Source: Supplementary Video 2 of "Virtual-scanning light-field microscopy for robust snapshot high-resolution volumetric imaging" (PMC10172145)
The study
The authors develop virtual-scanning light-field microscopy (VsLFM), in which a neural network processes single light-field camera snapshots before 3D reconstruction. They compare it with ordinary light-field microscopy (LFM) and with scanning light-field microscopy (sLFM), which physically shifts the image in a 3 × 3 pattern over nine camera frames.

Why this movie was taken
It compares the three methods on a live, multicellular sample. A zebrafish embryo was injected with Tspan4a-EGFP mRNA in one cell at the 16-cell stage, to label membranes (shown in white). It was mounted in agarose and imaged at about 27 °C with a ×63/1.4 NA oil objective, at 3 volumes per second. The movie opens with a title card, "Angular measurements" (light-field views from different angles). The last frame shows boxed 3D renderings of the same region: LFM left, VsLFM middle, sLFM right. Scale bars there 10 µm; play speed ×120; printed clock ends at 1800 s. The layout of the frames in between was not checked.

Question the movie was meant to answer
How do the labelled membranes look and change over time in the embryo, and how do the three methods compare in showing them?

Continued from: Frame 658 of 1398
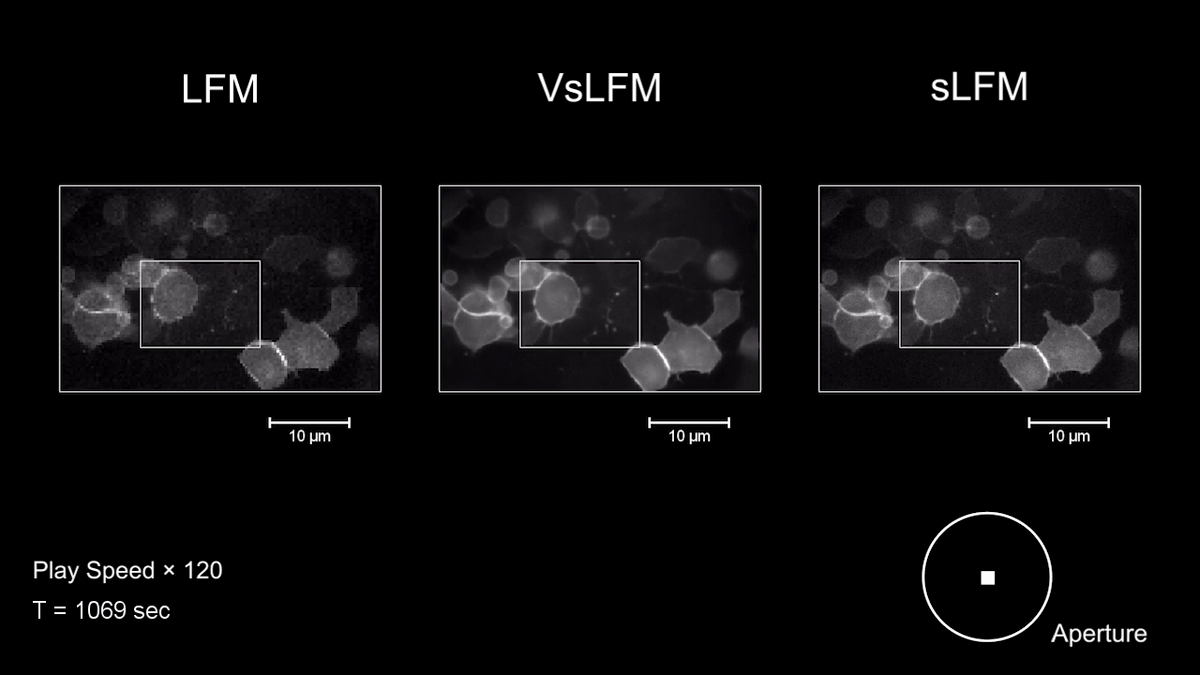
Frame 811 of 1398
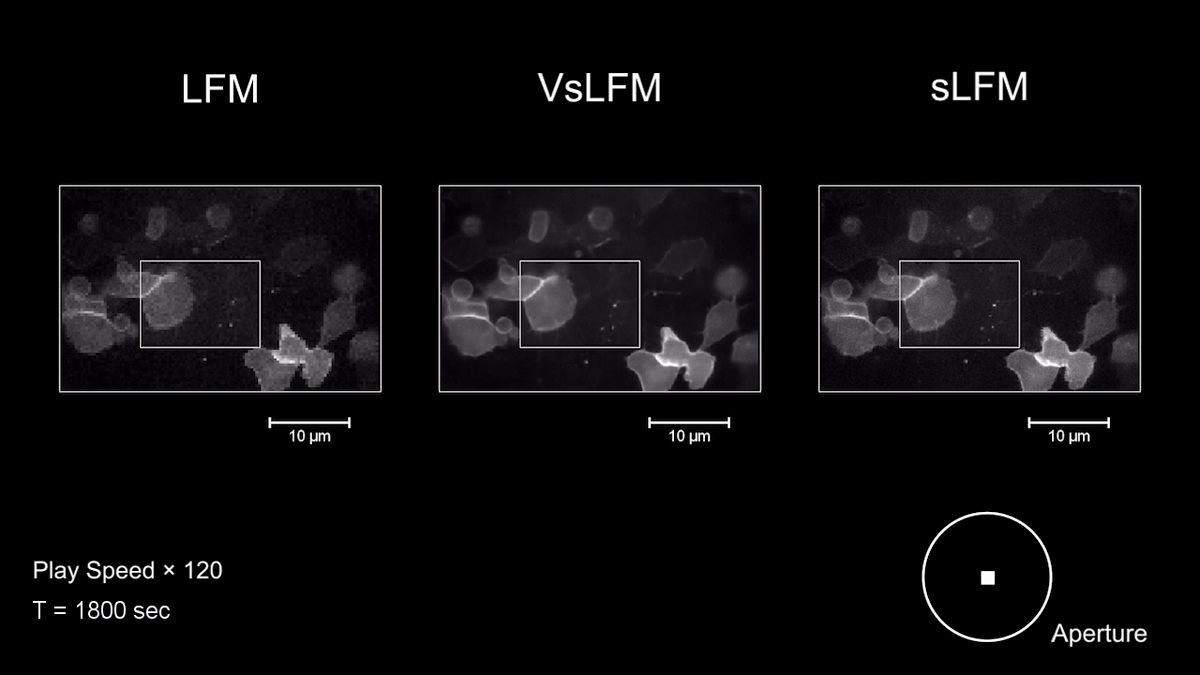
The cell with the spiky edge in the lower pair is very probably dividing. It starts to draw in its broad, angular body between about 1100 and 1150 s, and is smooth and nearly spherical from about 1540 to 1640 s. Mitotic cells round up like this when cortical actomyosin tightens. It brightens without a large rise in its summed signal, as expected if the same labelled membrane is packed into a smaller outline. At about 1660 s small round blebs swell from its surface, chiefly at opposite ends, and by about 1690 s a furrow separates two rounded lobes, which stay distinct to 1800 s. In other dividing cells, blebs at the poles release pressure while the equator constricts (PMC7423972). Dying cells also round and bleb, and no chromosomes are visible, but the blebs and single furrow appearing within about a minute fit cytokinesis better. Its broad link to the right-hand cell shrinks as that cell becomes spindle-shaped, but it keeps the bright contact with its lower-left partner.

The central cell instead spreads and builds a straight, bright junction with its upper-left neighbour, so its earlier rounding did not lead to division here.

The bright bead persists near its old position with a few remaining dots, as anchored vesicles would. VsLFM and sLFM agree on the lobes and dots; LFM renders both coarsely.

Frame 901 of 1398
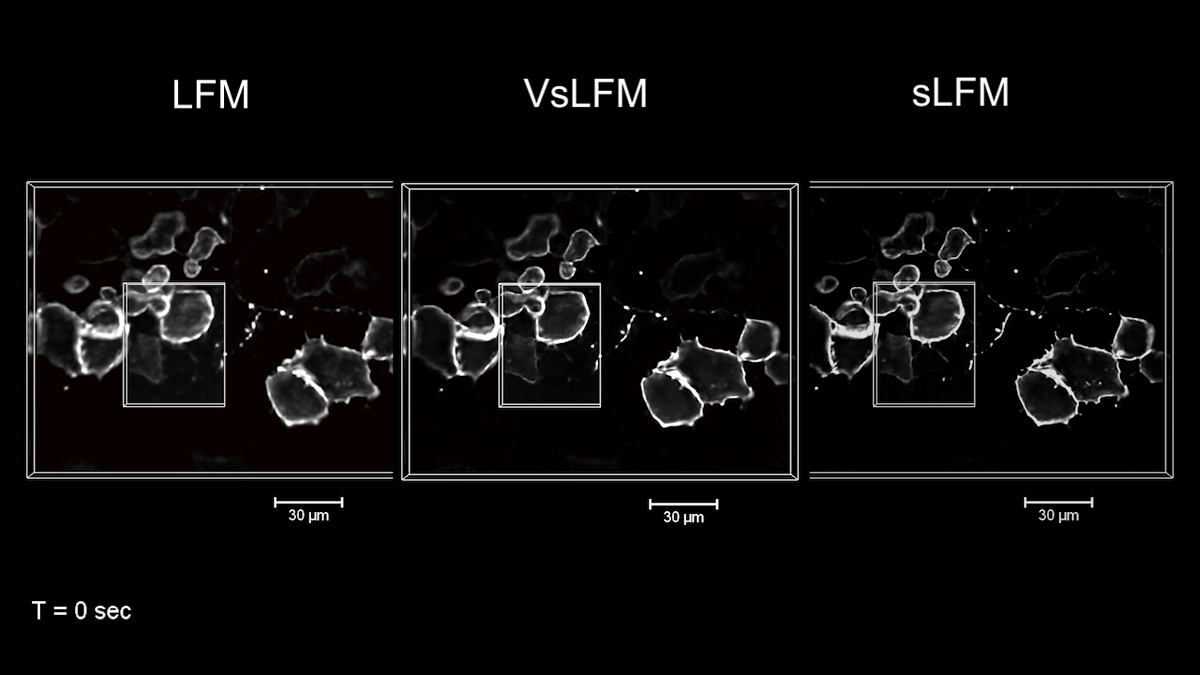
The embryo has not reversed its changes: the clock is back at zero, and the same starting membranes now appear as a 3D reconstruction. With light reassigned to depth, Tspan4a-EGFP concentrates in thin cell rims, so much of the earlier interior haze was probably membrane above and below rather than vesicles. The faint patch below the central cell has its own angular outline, supporting a weakly labelled cell.

The spiky cell bears short projections along much of its free edge, probably filopodia or retraction fibres, and meets its lower-left partner at a thick, ragged contact. A beaded thread runs from the bright beads almost to the right-hand cell, revising my view that no cell body joined it. That cell may have left it as a retraction fibre, or it may be a long filopodium. It could also be an intercellular bridge: in other zebrafish gastrulae, sister cells stay joined after division by membrane tethers up to about 1 µm thick and several cell diameters long (PMC3102083).

By the new bar the central cell is about 22 µm wide, within the 20–25 µm reported for cells of the zebrafish gastrula (PMC3102083), so my earlier lengths were probably about fourfold too small. VsLFM and sLFM show sharper rims and threads than LFM.

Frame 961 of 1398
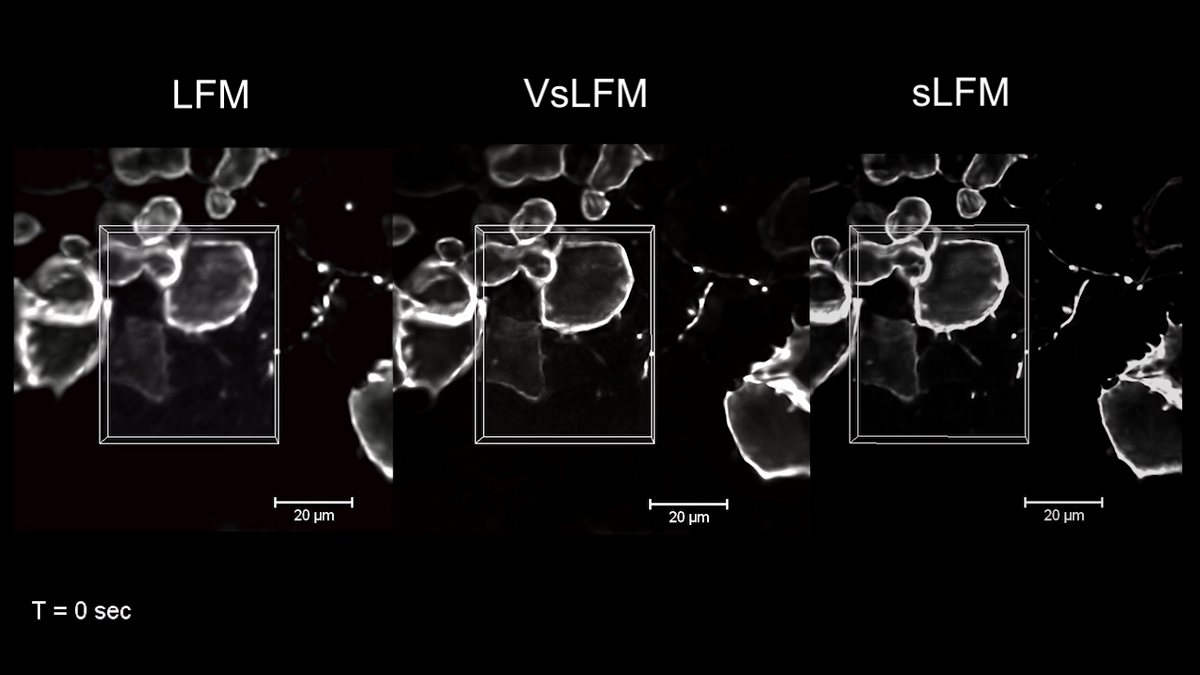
The embryo is still at time zero, so no cell has grown or moved; the enlargement only adds detail about the starting membranes. The central cell, about 23 µm wide, bears short spikes on its lower and right edges in VsLFM and sLFM. These support the bristles I earlier placed near the noise as real protrusions, probably actin-filled filopodia or short retraction fibres. LFM turns many of them into rim beads.

The central cell's upper-left side meets a lobed body along a bright, curved border, which could be an adhesive contact, although overlap in depth may still contribute. The lobes could be blebs of one cell or two small cells. The angular cell below has a thin, continuous rim, so it is probably weakly labelled rather than merely blurred.

The kinked strand is nearly continuous in sLFM but beaded in LFM, so some LFM gaps are resolution effects. The larger swellings remain in all three methods. At about 1–2 µm, blur included, they fit the migrasome range reported elsewhere, but do not prove that identity.

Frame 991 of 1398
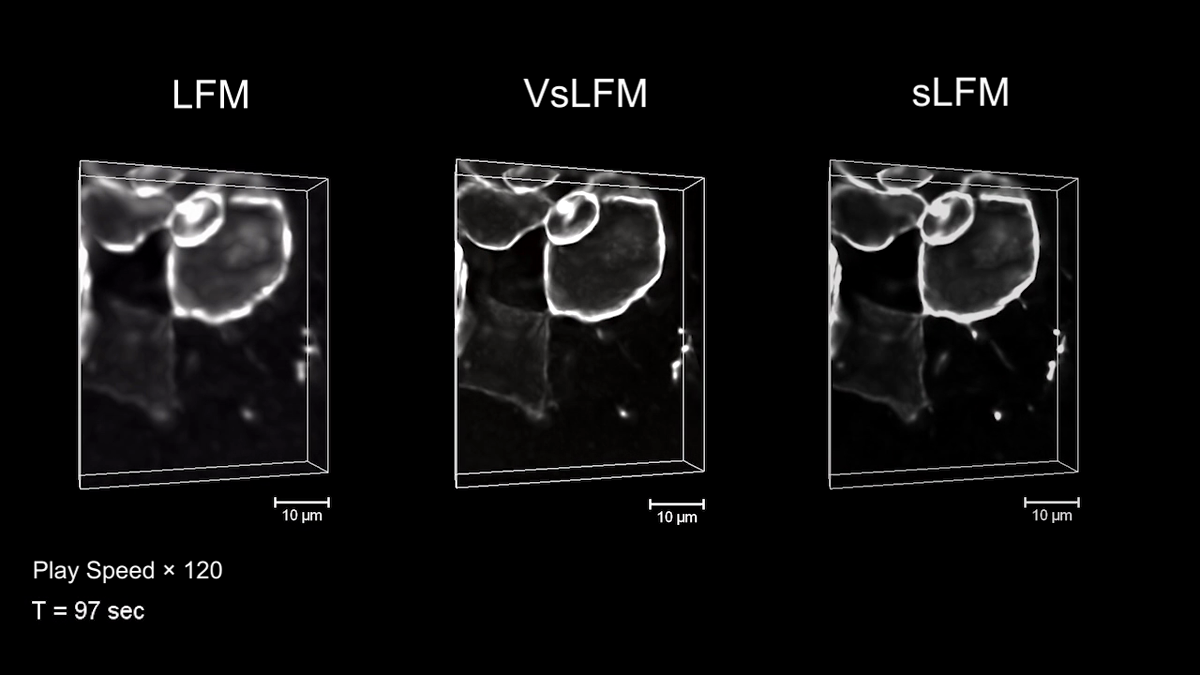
The lobed cell beside the central cell separates into two outlined parts. Its lobe next to the central cell narrows to a crumpled, bright knob by 61 s and a small ring about 5 µm wide by 79 s. By 97 s a smooth, bright-rimmed body about 9 µm across overlaps the central cell's upper-left corner, while the broader part has drawn back and tapers to a point touching it. In other cells, pressure inflates membrane detached from the cortex, then actin and myosin rebuild underneath and pull it back. Swelling within about 20 s suits such a bleb, but the two separate outlines suit a small cell or pinched-off fragment just as well, and movement from another depth could also widen the ring. The bright spot inside may be folded membrane or the neck seen through the body.

The central cell's lower-left side sharpens into a corner meeting the weakly labelled cell, where a speck and short strand appeared earlier. A tether pulling there is a guess, since the slight turn of the view contributes. Fine strands lie below the cell, apart from the short stub at its base. The beads persist. LFM shows the bright-rimmed body but blurs the fine spikes.

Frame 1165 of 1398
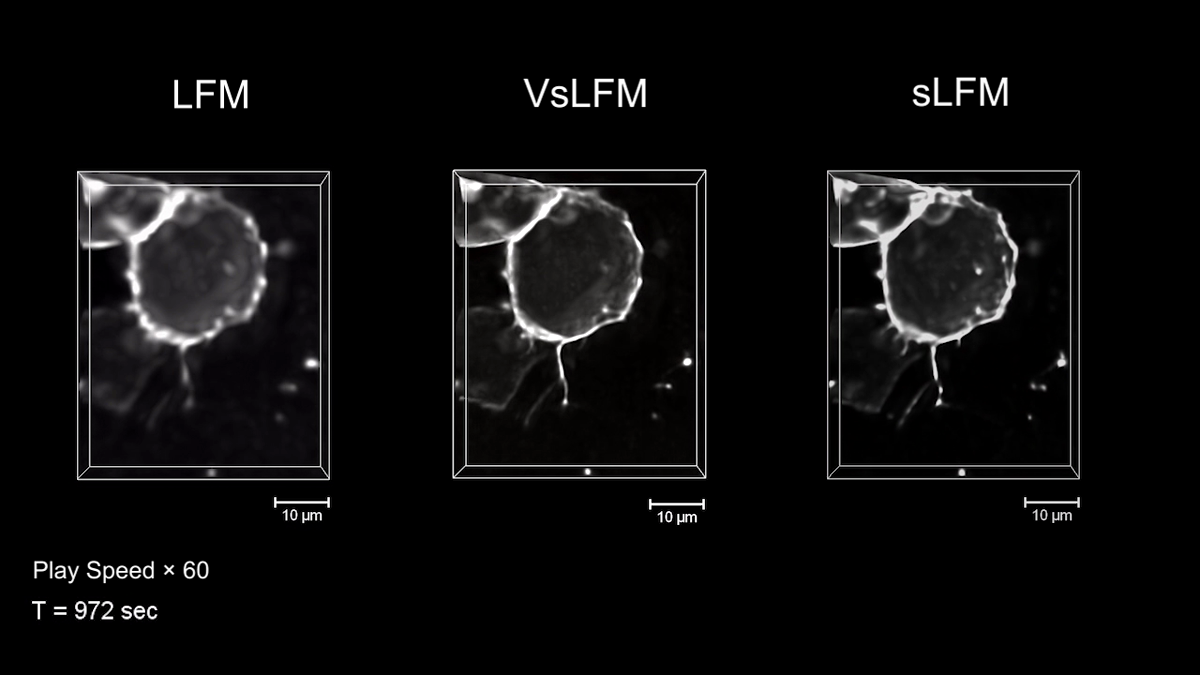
The central cell changes neighbours while it rounds up and roughens. Its original oval neighbour moves away and leaves this region by about 760 s. A second labelled cell, touching the same corner by about 420 s, forms a bright, flat border with it by 620 s. The strong contact is therefore probably a new adhesion rather than the old one tightening.

Beneath the cell, the short stub and the nearby fine strands join into a forked process by about 570–620 s, with arms reaching some 14 µm from its base toward the dark space and the weakly labelled cell. The arm on the dark side then swings inward, and by 972 s one straighter, brighter strand about 11 µm long dominates, ending in a bead, while the other arm still runs beside it. The arms already reached at least this far, and the cell's lower edge barely withdraws between 620 and 972 s. Existing strands zippering or being pulled together therefore explain this better than a trailing retraction fibre or fresh filopodial growth.

The rim gains short spikes. A bright patch on the opposite side shrinks to a spike and then largely disappears. The supposed bleb fades but lingers as a small ring for many minutes, weakening a rapid-bleb reading; a small cell or internalised membrane remains possible. LFM blurs the strand that VsLFM and sLFM resolve.

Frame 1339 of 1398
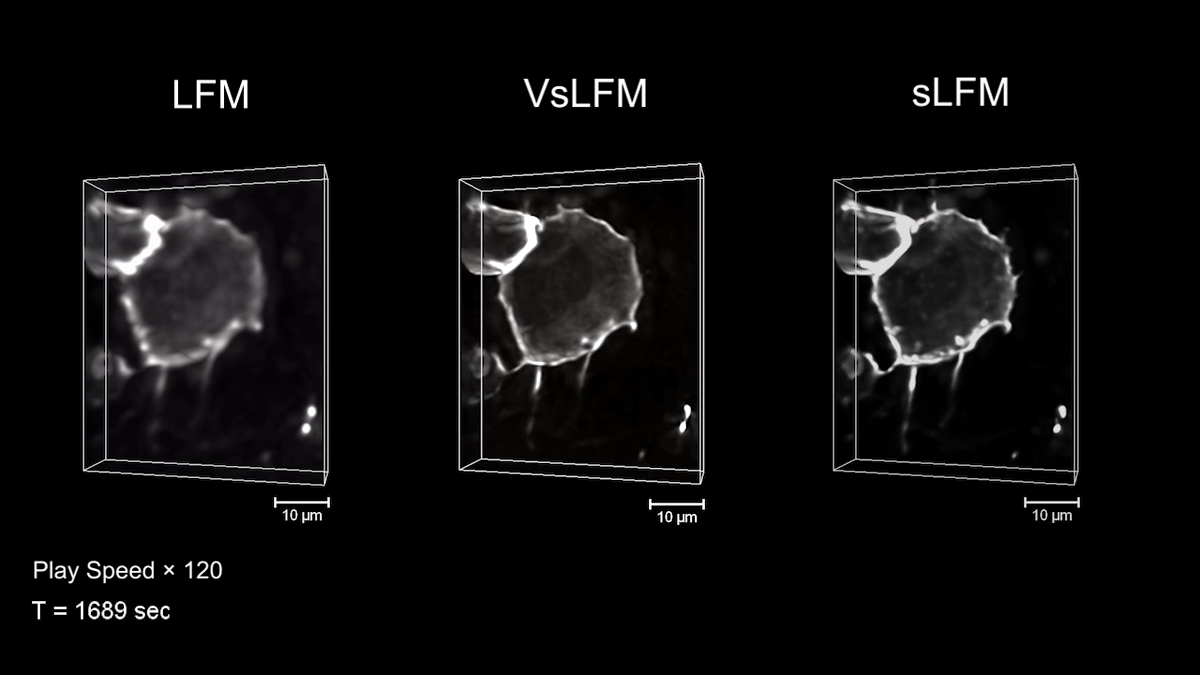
The central cell gathers its lower process into one strand and then lengthens it. At 1044 s the stem still splits about 8 µm from the cell; by 1098 s the split has moved out to about 13 µm with only short arms, and by 1152 s the tip is a single bead. This suggests that arms kept zippering together. With no fork left, the strand then grows from about 14 to 18 µm by 1310–1347 s, mostly because its tip advances, while the cell edge retreats less than 2 µm. Filopodial growth would fit, at a slow 1 µm per minute or so, as would a tether anchored to an unlabelled neighbour and drawn out.

A second strand starts as a spike 3–4 µm long at about 1008 s and reaches 9 µm by 1455 s, and a third, shorter one lies between by 1310 s. By 1689 s the first is bright only near its base.

The cell's underside flattens between corners by 1233 s, perhaps under pull from these attachments. Its border with the upper-left neighbour stays bright but bows into the central cell by 1509 s, though the turning view contributes. The weakly labelled cell's outline breaks into bent edges, then a small ring and curled thread, so it has retracted, moved or turned out of view. A thin, kinked thread links the separate bright beads until about 1310 s; they then persist as a compact pair. LFM loses much of the strands.

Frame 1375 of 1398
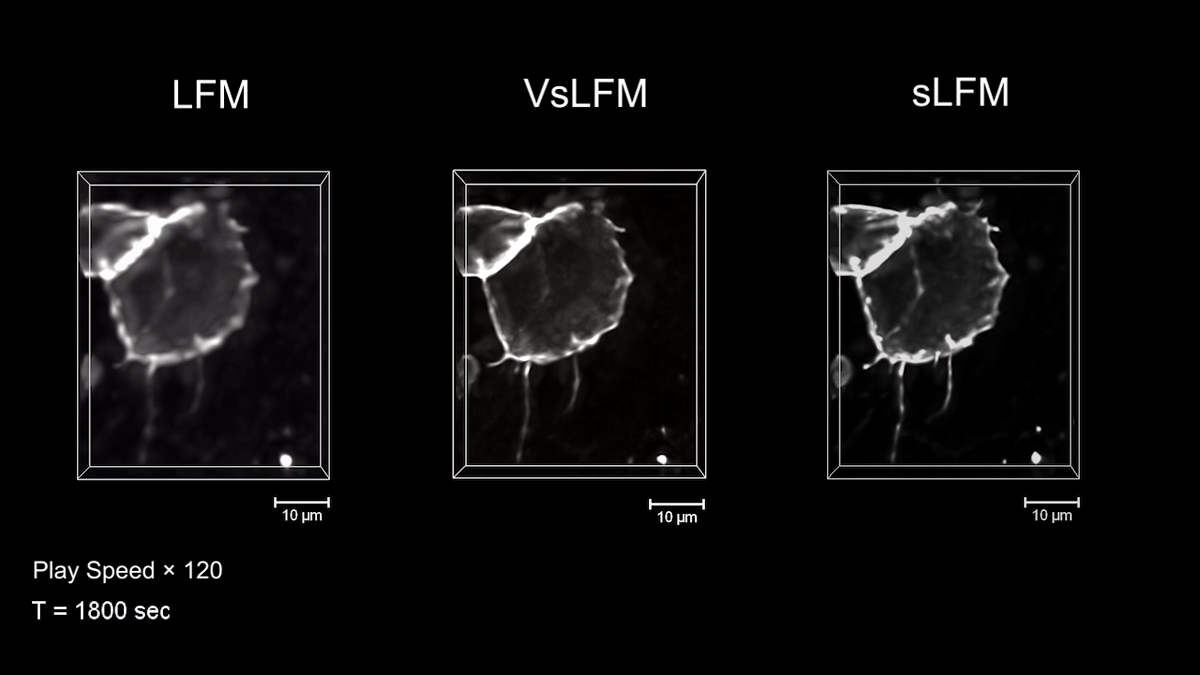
The central cell flattens its border with the upper-left neighbour: the bowed contact at 1689 s becomes a straight, bright band by 1797 s, probably as junctional tension and the pressure from each cell rebalance. The brightness continues along the central cell's upper edge past the neighbour's corner, perhaps as another contact or a membrane fold. A thin, bent line crosses its face at 1797 s, having been absent or very faint at 1779 s. It is sharp in sLFM, broad but clear in LFM and faint in VsLFM, so it is probably real: a ridge, or the edge of an overlying cell. No furrow suggests division.

The right flank grows more angular and spiky, while both lower strands survive. The first still spans about 18 µm, so its dimming at 1689 s was not retraction.

The paired beads shift about 6 µm away from the cell by 1725 s, too much for the small turn alone, and by 1743 s appear as one bright body. They may have been released or dragged, then fused or overlapped, which weakens my idea of firmly anchored vesicles. After 1800 s only the view turns. LFM keeps the contact and bead, but blurs the strands.

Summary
Tspan4a-EGFP marks the membranes of cells that probably descend from one injected blastomere, so labelled cells and fine threads stand out among largely unlabelled neighbours. At 0 s the embryo holds cohesive groups with bright contacts, a faceted central cell about 22 µm wide, and beaded threads crossing the dark spaces. The changes in angular views and in 3D rotation at fixed clock times are not movement.

The cells then remodel over 30 minutes, probably as cortical tension, adhesion and neighbour pressure rebalance. The central cell swaps partners: an oval neighbour moves off to the left group by about 720–760 s, while another cell forms a bright, flat contact with it by 620 s. By 377 s the lower pair's ragged boundary becomes smooth. The kinked thread breaks into dots by about 500 s, while the thread toward the right-hand cell stays largely continuous past 1050 s and a bright bead persists. In the lower pair, the spiky cell rounds from about 1100–1150 s, is nearly spherical by 1540 s, blebs at about 1660 s and is furrowed into two lobes by about 1690 s, very probably dividing. Beneath the central cell, fine strands join into a fork by 620 s, gather into one strand by about 1150 s, and span about 18 µm by 1347 s. A second strand lengthens beside it from about 1008 s, and the border with the upper-left neighbour straightens by 1797 s.

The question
The movie answers this clearly for what it shows, but only partly for accuracy and mechanism. Membranes form bright rims and contacts, spikes and beaded threads, which reshape over minutes (frames 484–811 and 991–1375). VsLFM resolves thin strands and rims much better than LFM and closely resembles sLFM: the main basal strand appears about 0.5–0.7 µm wide in both, but often 1 µm or more in LFM (frames 1213–1300). VsLFM is not equal to sLFM everywhere. The second strand has roughly half to two-thirds of the contrast it has in sLFM, and the late line on the central cell's face is faint in VsLFM though LFM shows it (frames 1261, 1300 and 1372). LFM keeps cell outlines, large contacts and bright beads. No clear scan-motion artefact appeared, so VsLFM's advantage for fast movement goes untested. There is no independent reference image, and display contrast may contribute to the differences.

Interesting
First, the central cell's basal strands seem to zipper together and then lengthen at roughly 1 µm per minute, while its edge moves little. They may be slow filopodia or tethers drawn out by unlabelled neighbours (moderate confidence in zippering and extension, low on mechanism). Imaging F-actin with a second membrane label in all cells, and cutting a strand by laser, would separate these.

Second, one thread fragments while its beads and another thread last, and a bead pair later shifts about 6 µm away from the cell. This could be a retraction fibre breaking down and releasing migrasomes, but some threads could be intercellular bridges left by division, which occasionally fragment in other zebrafish embryos (PMC3102083) (moderate for breakage, low for identity and release). Tracking labelled cells from before the threads form, with an integrin marker and electron microscopy, would test it.

Third, the dividing cell's broad link to the right-hand cell shrinks, but it keeps the lower-left contact through rounding, blebbing and furrowing. It may retain one junction selectively (high for division, low for selectivity). Histone, E-cadherin and myosin reporters, followed past 1800 s with a caspase reporter, would confirm division and test this.

